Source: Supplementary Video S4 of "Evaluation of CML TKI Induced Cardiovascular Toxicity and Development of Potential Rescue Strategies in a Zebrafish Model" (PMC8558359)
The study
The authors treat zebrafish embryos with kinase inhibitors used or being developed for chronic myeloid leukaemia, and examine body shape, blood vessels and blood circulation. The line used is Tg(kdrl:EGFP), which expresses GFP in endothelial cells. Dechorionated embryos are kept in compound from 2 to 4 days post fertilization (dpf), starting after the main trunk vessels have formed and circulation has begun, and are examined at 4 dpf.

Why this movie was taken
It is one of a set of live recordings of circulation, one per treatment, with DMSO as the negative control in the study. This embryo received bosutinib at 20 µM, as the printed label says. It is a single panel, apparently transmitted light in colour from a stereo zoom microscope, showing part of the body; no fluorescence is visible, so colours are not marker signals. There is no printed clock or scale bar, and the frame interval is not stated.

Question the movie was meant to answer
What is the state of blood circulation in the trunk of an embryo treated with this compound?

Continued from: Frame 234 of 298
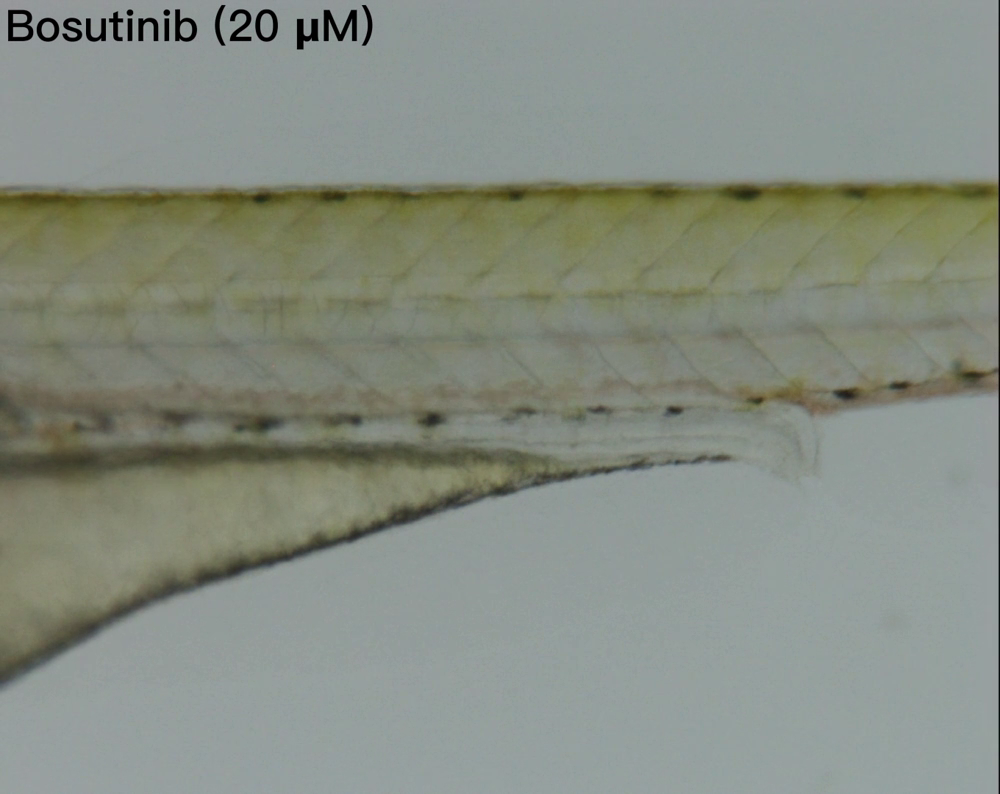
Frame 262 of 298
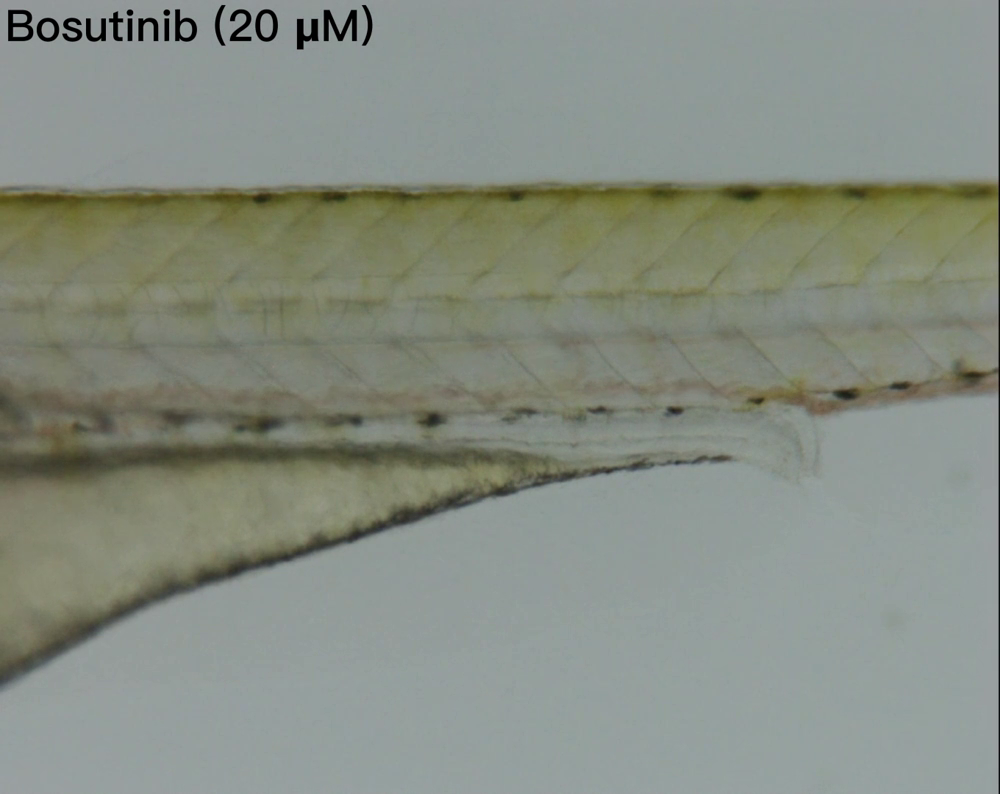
The trunk circulation keeps its state: red cells travel headward in the cardinal vein, at about a segment in 34 frames beside the yolk, and tailward in the aorta. The clumps and pale gaps along the upper edge of the venous blood beside the tapering yolk are redrawn from moment to moment because cells are passing, while somite boundaries and melanophores stay fixed. A stalled or rocking column would not carry its clumps steadily in one direction.

Intersegmental drainage continues. The dark clump beside the yolk is now in the lower part of its vessel, and a fresh group starts down the vein two segments nearer the tail. The vein ahead of the vent still holds a close file of cells, which moves much more slowly than blood in the axial vein and takes tens of frames to pass from the notochord to the belly. Such slow passage fits narrow, high-resistance vessels, and a weak driving pressure could add to it. Ascending intersegmental arteries remain unresolved.

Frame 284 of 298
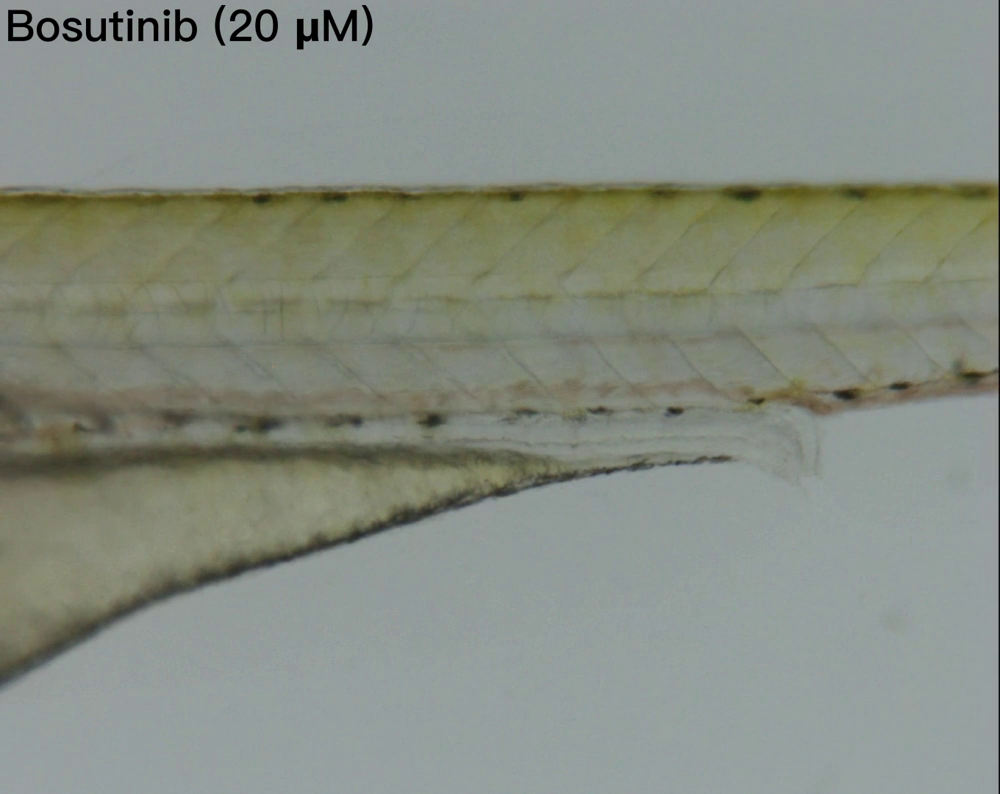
The trunk circulation has not visibly changed state. Cardinal vein clumps still move headward beside the yolk, at about a segment in 32 frames, and the aorta still carries red cells tailward. The dark clump beside the yolk reaches the cardinal vein, some 130 frames after it appeared near the horizontal midline, which shows how slowly this intersegmental vein empties. The small hindgut vessel begins to deliver another clump.

Flow in both axial vessels never reverses, so the heart is producing net circulation even though it is out of view. Aortic speed fluctuates from moment to moment, but not regularly enough here to count heartbeats. The vessels show no rhythmic widening, and the muscle and gut are not nudged in time with a pulse. Heart rate and stroke strength therefore cannot be read from this region.

The axial vein neither drains nor widens, so delivery and return remain balanced. The gut border against the yolk stays flattened.

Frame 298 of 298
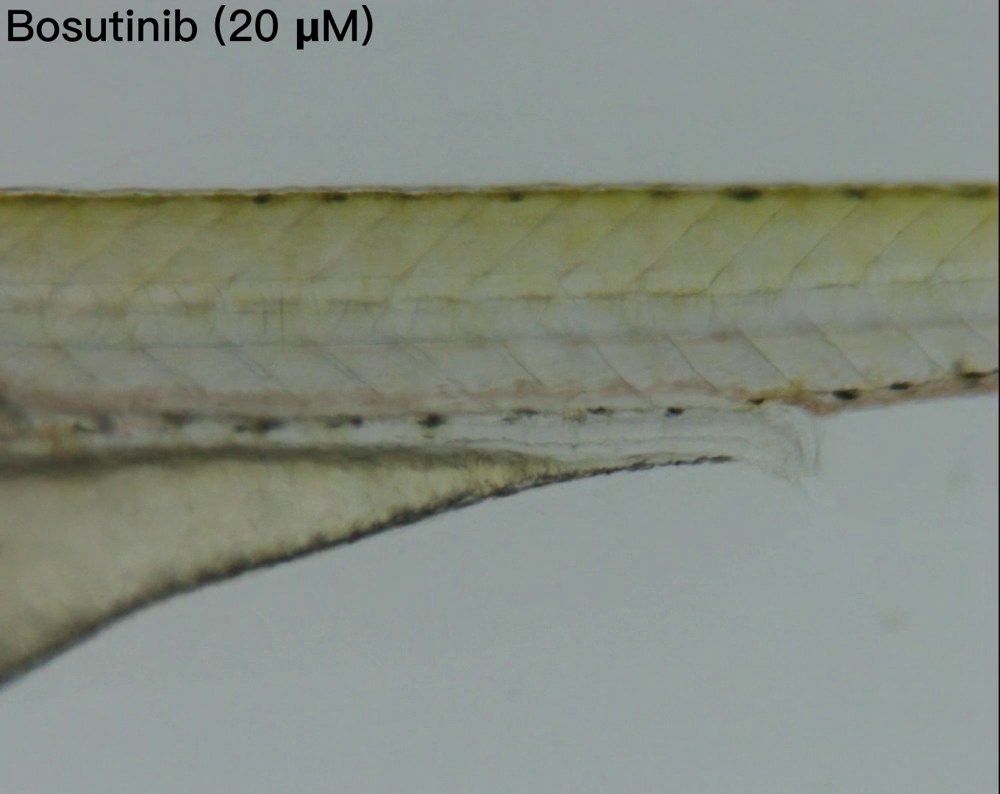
Blood is still flowing at the end of the recording. Red-cell clumps move headward in the cardinal vein, at about a segment per 30 frames beside the yolk, and tailward in the aorta, without stopping or reversing. The smoother look of the venous band does not mark a slowdown. The small hindgut vessel empties another clump into the axial vein.

Over the whole movie, this embryo on 20 µM bosutinib keeps a working trunk loop: aorta outward, cardinal vein back, at least five intersegmental veins draining from the back, and a gut vessel joining near the vent. No bleeding is obvious in this region. Yet the flow is slow beside the study's DMSO embryo. At the same number of frames, red cells there move about six times faster in the cardinal vein and some two to four times faster in the aorta. If the two were filmed at one frame rate, as their similar lengths suggest, this embryo's circulation is intact but sluggish. A weaker or slower heart, higher vessel resistance or embryo-to-embryo variation could explain it, and none of these is measured here.

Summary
This embryo on 20 µM bosutinib has a working but slow trunk circulation. From frame 1 to frame 298, red cells run tailward in the dorsal aorta, just under the notochord, and headward in the posterior cardinal vein, along the ventral muscle edge. Neither stream stops or reverses. Venous blood crosses a muscle segment in about 27 to 34 frames beside the yolk, and in roughly 80 to 100 frames behind the vent. Aortic blood crosses one in about 6 to 8 frames beside the yolk and 20 to 30 near the vent. The aorta probably slows as branches draw blood off, and the vein probably speeds up as tributaries join.

At least five intersegmental vessels carry red cells from the back down toward the axial vein, one almost continuously (ahead of the vent) and the others in sparse clumps, for example near frames 5 to 95 and 150 to 280 beside the yolk. A small vessel beside the hindgut delivers cells to the axial vein near frames 95 to 125, 155 to 185, 205 to 260 and from 275. The gut border over the yolk also changes: a forward bulge flattens gradually, and the stretch nearer the vent thickens near frames 105 to 130. No obvious bleeding appears in this region, and the trunk muscle stays still. Elapsed time is unknown.

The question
Circulation is present. Opposite, sustained flow in aorta and vein, plus drainage through intersegmental veins, means that blood completes the loop through the trunk. Two recordings from the same study calibrate this. In the DMSO embryo, at the same magnification, cells move about six times faster in the cardinal vein and some two to four times faster in the aorta per frame. In an embryo on 10 µM dasatinib, red tint remains near the vent but no moving blood is detectable in the trunk vessels.

Bosutinib therefore leaves this embryo between the two: perfused, but slower than the control. The comparison assumes one frame rate for all recordings and rests on one embryo per treatment. It does not say whether a weaker heart, narrower vessels or individual variation is responsible. Ascending intersegmental arteries are not resolved, so perfusion cannot be scored vessel by vessel.

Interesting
The body at the yolk end of the view is about a quarter deeper than in the DMSO embryo, mostly because the yolk is broader and tapers gradually toward the vent. Slow yolk absorption, developmental delay or mild oedema could cause this. I am fairly sure of the difference between these two embryos but not of its cause. Measuring yolk area from 2 to 4 dpf and staining neutral lipid, against DMSO siblings, would separate these.

Red cells are unevenly spread: long, cell-rich stretches alternate with pale gaps in the aorta and in the slow vein behind the vent, where the haemoglobin tint is strongest. Slow flow may let red cells gather in loose groups. The DMSO embryo's venous flow is also slowest and its tint strongest in that place, so part of this is normal anatomy; confidence in a drug effect is low. High-speed imaging of gata1:DsRed; kdrl:EGFP larvae, with heart recordings, would measure cell density, vessel width and speed together.

The gut border shifts over the yolk while the hindgut stays still. This could be an early gut contraction, which is normal by 4 dpf (PMC7859111), or movement of the yolk surface. The DMSO embryo also shows change above its yolk, so I would not ascribe it to bosutinib. Longer recordings with spatiotemporal maps of the gut wall would test it.

